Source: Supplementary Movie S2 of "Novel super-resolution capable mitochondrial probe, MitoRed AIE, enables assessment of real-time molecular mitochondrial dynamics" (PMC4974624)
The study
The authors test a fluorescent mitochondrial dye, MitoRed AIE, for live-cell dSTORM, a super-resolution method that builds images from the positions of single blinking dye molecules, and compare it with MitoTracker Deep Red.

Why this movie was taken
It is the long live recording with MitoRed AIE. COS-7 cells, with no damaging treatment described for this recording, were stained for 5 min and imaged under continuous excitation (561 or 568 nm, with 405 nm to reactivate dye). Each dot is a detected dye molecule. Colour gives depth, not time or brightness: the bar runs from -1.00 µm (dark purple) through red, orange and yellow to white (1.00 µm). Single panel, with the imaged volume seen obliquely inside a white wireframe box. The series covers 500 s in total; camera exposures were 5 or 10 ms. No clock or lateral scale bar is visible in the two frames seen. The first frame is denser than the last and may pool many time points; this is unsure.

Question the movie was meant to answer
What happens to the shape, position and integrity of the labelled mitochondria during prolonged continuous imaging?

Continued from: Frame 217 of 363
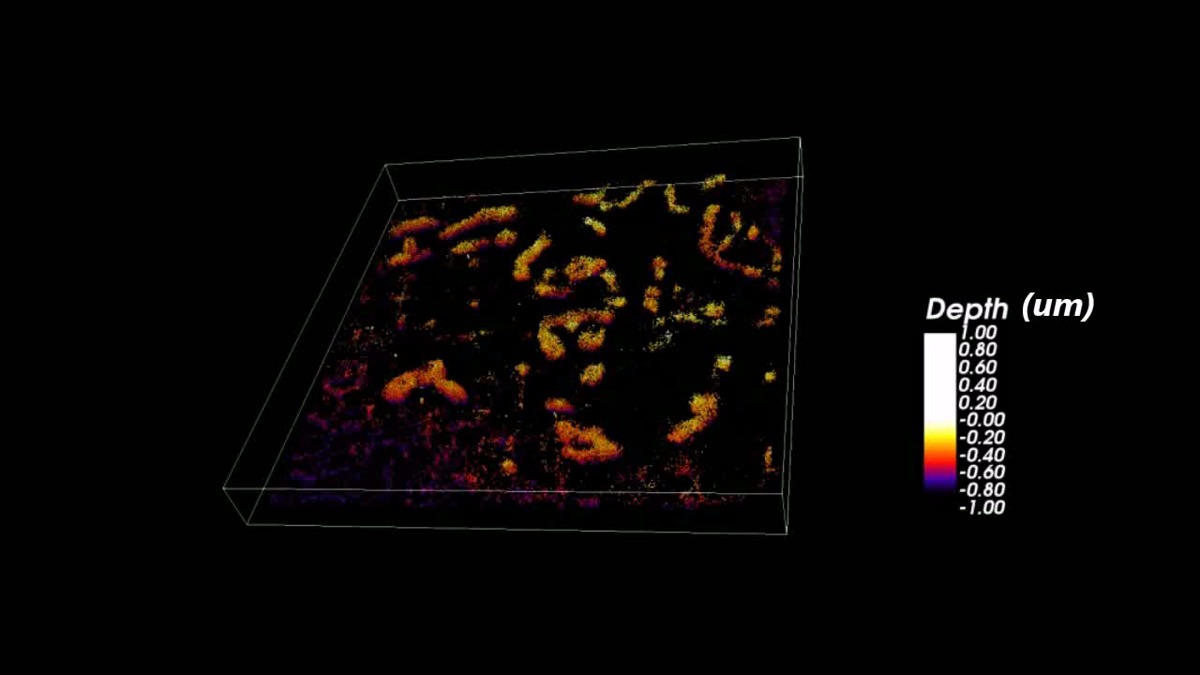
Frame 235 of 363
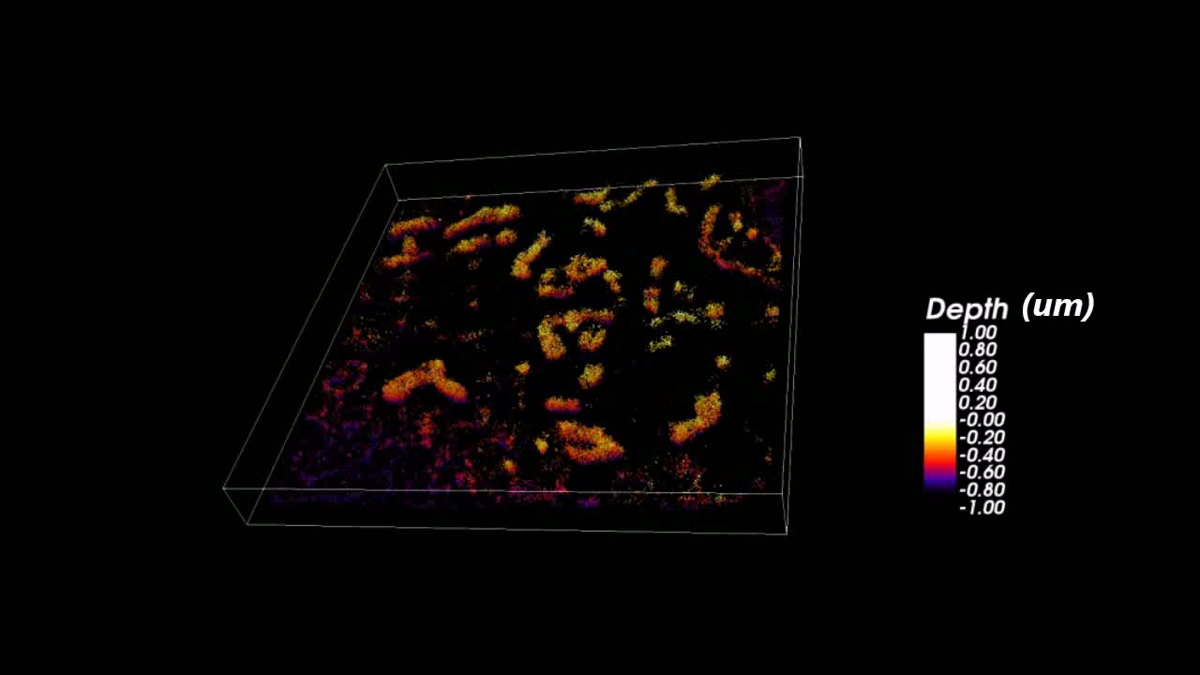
The mitochondria pass through a quieter spell, with small adjustments rather than new swings. The rod near the front right holds the oblique position it reached earlier, so that swing left it in a lasting new pose rather than flicking back. Its upper part becomes rounder and its lower part a narrower tail, perhaps as the upper end bends or tilts toward the viewer; one bulbous end is weak evidence of swelling.

The curled body's gap narrows and partly fills while the area it covers scarcely grows, which suits a tightening bend better than uptake of water, though detections spilling across the gap could look the same. The short rod just above it lengthens slightly, and a small cluster gathers beside the curled body, perhaps a mitochondrion or tubule tip arriving; because each display keeps earlier molecules, its persistence over a few updates could reflect one brief visit. At the right edge of the volume, two small bodies fade together, as they would if they moved out of the sampled depth or field, or lost detectable dye.

The large bent tubule and most rods keep shape and depth, so light-driven fragmentation is still not evident.

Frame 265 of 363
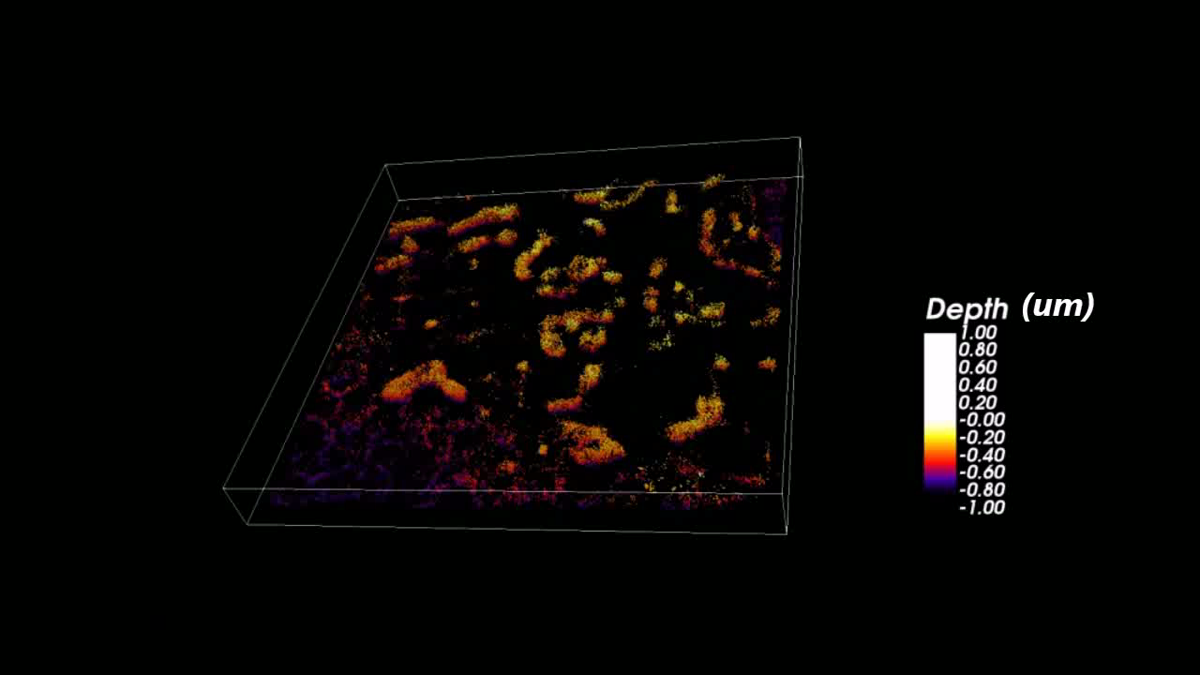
Two mitochondria above the curled body approach end to end. The shallower oblique rod grows a tail toward the deeper horizontal rod, and from mid-interval they nearly meet, with intermediate depths at the junction. The tail builds up over successive updates, which favours an extending end over a single burst of blinking; mere persistence says little, since the overlapping windows hold any molecule on display for many updates. Motor-driven extension could bring the ends together, but fusion would require both membranes to merge and contents to mix, which this dye does not show.

Other local changes accumulate. At the right edge an elongated mitochondrion appears where almost nothing was detected, probably by arriving from outside the sampled volume. At the left edge the stub of an L-shaped body parts from the rod beneath it; division is possible, but a second rod sliding under the stub would look the same. The thin inner strand of the hook-like loop loses nearly all its detections, through withdrawal, breakage or dye loss. Near the front right, a sparse thread joins the rod's rounded end to the small body beyond, though few molecules define it.

The curled body's gap opens toward its free side as the opposite limb thins, weakening the idea of progressive tightening. The large bent tubule stays put, and general swelling remains absent.

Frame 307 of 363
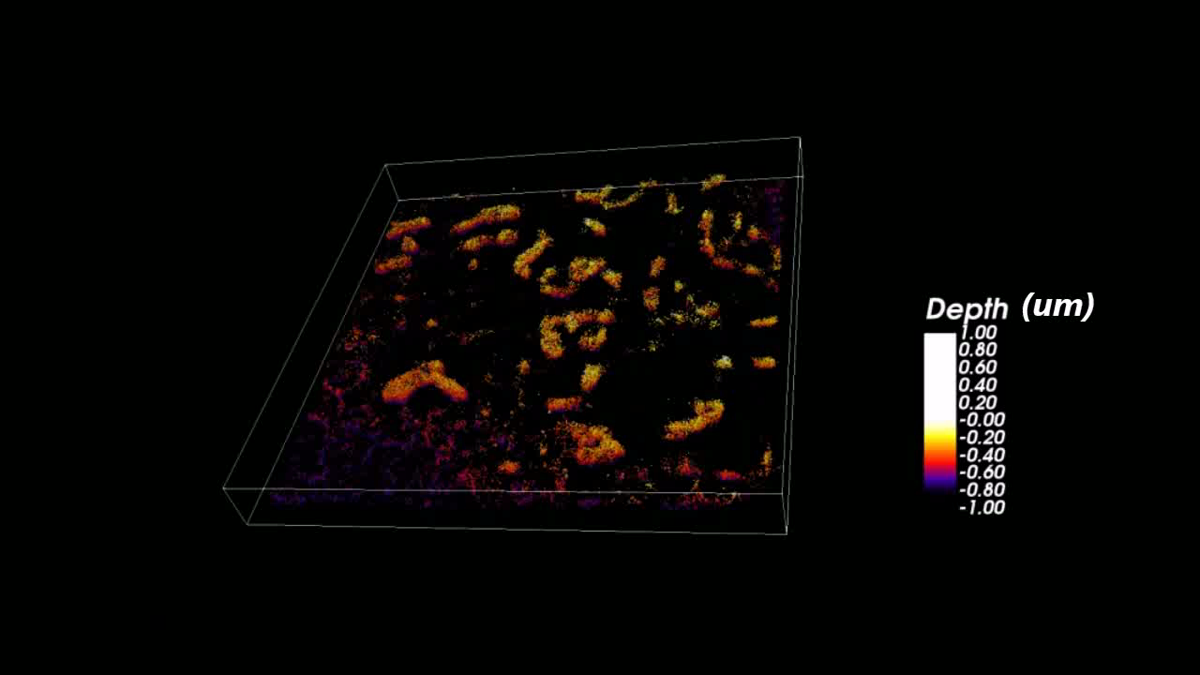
The end-to-end approach above the curled body proves temporary: the two ends come closest in the first half of the interval, then the oblique rod's tail withdraws, leaving a clear gap from the deeper horizontal rod. This argues against a lasting fusion. A brief touch, or two ends that merely passed close, fits better, although a short exchange of contents would be invisible here.

At the right edge, the newly arrived mitochondrion fills in and stays, a deeper thin one appears along the near edge, and an oval body there reshapes into a slim rod. Organelles are therefore still moving late in the recording. The mitochondrion near the front right loses its rounded upper end and becomes a slimmer, gently curved tubule, so swelling is less likely to explain that bulge than bending or tilting. The thread from it disappears early, so a stable link was never established; the small body beyond thins, then returns at a shallower depth.

The ring-like pair now reads less like a ring: its left piece joins the lower arc as a hook, while the upper arc and the body beside it form an arch, together suggesting an S. Whether they are continuous is unclear. The curled body loses part of its limb nearest the horizontal rod and extends on the other side, keeping a small gap. The large bent tubule keeps its form, without general swelling or fragmentation.

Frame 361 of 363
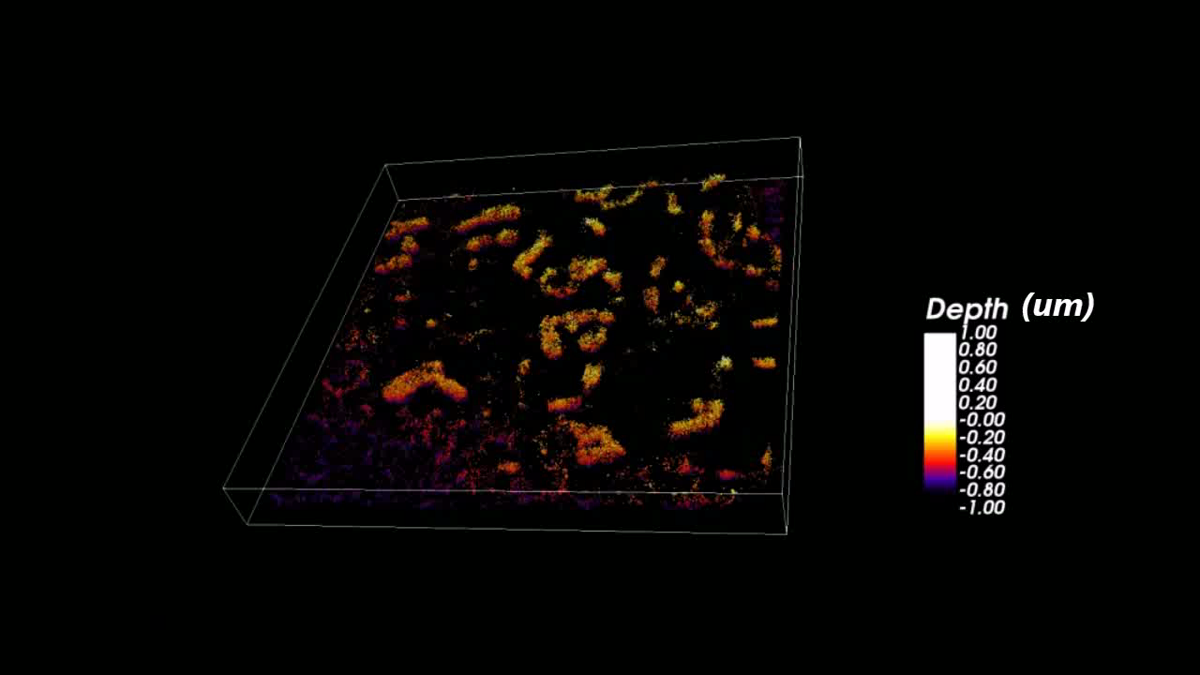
The mitochondria make a last set of small adjustments, then the recording ends on a held reconstruction: after about frame 325 even isolated molecules stay put, so the final stillness is not biological evidence.

Before that, the mitochondrion near the front right shows a clearer notch at its upper end, leaving a short spur beside a hooked tip, while its lower tip draws in. Bending fits this, though uneven sampling could also carve the notch. The lower part of the oblique rod above the curled body narrows to a faint point directed at the horizontal rod, but the gap between them stays open, so no second approach is shown. The hook and arch made by the ring-like pair keep their outlines, which leaves no closed ring there.

The curled body keeps its gap and the large bent tubule its form to the end. Across the recording, these mitochondria moved and bent locally without general swelling or fragmentation. That argues against gross light damage, but membrane potential and respiration were not measured.

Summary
Mitochondria make ATP across their inner membrane and, in other work, ride on microtubules while fusing and dividing. MitoRed AIE marks where they lie, molecule by molecule. Here most thick bodies stayed anchored while free ends, thin tubules and a few whole mitochondria moved.

The opening reconstruction (frames 1 to 42) matches the companion rendering of all time points, so it pools the recording. Its branched body superimposes successive poses of one front-right mitochondrion. Frames 43 to 117 hold the first time window; from 118 to 325 the display updates every three frames, then it is held again. If these even steps span the 500 s, each update advances about 6 s and each picture pools about 80 s.

On that estimate, the front-right mitochondrion left its upright position between roughly 80 and 130 s (frames 144 to 156), with its lower end staying. Between about 200 and 260 s (frames 204 to 216) its lower end crossed to the other side while its upper end stayed. The long straight tubule became shorter and curved by frame 157. Two ends above the curled body came closest around frame 282, then parted by 291. A mitochondrion appeared at the right edge from about frame 258 and stayed. The curled body lost part of one limb and shifted by roughly 0.4 µm, while the large bent tubule held its place throughout.

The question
Partly answered. The larger mitochondria kept their positions and general forms, while some neighbours bent, swung, arrived or left (frames 97, 157, 217, 265 and 307). Shallow detections at the end were within about 5% of the first window, so there was no gross loss of label. No general swelling or network-wide fragmentation is evident. In the same paper's light-induced fragmentation movie, by contrast, many mitochondria end as rounded, separate bodies and one as an open ring; its dye and light dose may differ.

Integrity is less certain. The inner strand of the hook-like loop was lost between about frames 234 and 246, the shortened tubule stayed short, and a left-edge body separated into two by frame 264. Dye loss, uneven sampling, bending, normal division or mild damage could each explain these. The long windows also hide fast events. Without an unilluminated control or measures of membrane potential and respiration, the movie shows gross preservation, not normal function.

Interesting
First, the front-right mitochondrion moved sideways by shifting its ends in turn, first the upper and then the lower, so it has no fixed pivot. Motors may pull one end while a temporary tether, perhaps to the endoplasmic reticulum, holds the other; in COS-7 cells kinesin-driven tubules start mostly at such contacts [PMC7478960]. I am fairly sure of the two swings and unsure of the cause. Image it with microtubules and endoplasmic reticulum, then depolymerise microtubules with nocodazole.

Second, the deeper molecules form a lace in the pooled view and are about a quarter more numerous in later windows than in the first, without a continued rise. They could be dye in the endoplasmic reticulum, or background. Elsewhere, COS-7 mitochondria stained with a conventional dye developed a reticular background before swelling under light [PMC8161535], so this deserves checking, but no swelling followed here. Confidence is low. Co-image an endoplasmic reticulum marker and TMRM, with and without illumination.

Third, the temporary approach of two ends could be a brief fusion, a touch or passing at different depths; fusion followed by separation within a minute occurs in HeLa cells [PMC3359327]. The approach is fairly convincing, fusion a guess. Photoactivate matrix GFP in one partner and look for transfer. The ring-like arcs ended as a hook and an arch, against a closed ring; the curled body's gap persisted and could be a bend or a ring. Donut mitochondria accompany hypoxic stress in other cells [PMC12377718], but the gap was present in the first window, so prolonged illumination is unlikely to have caused it.

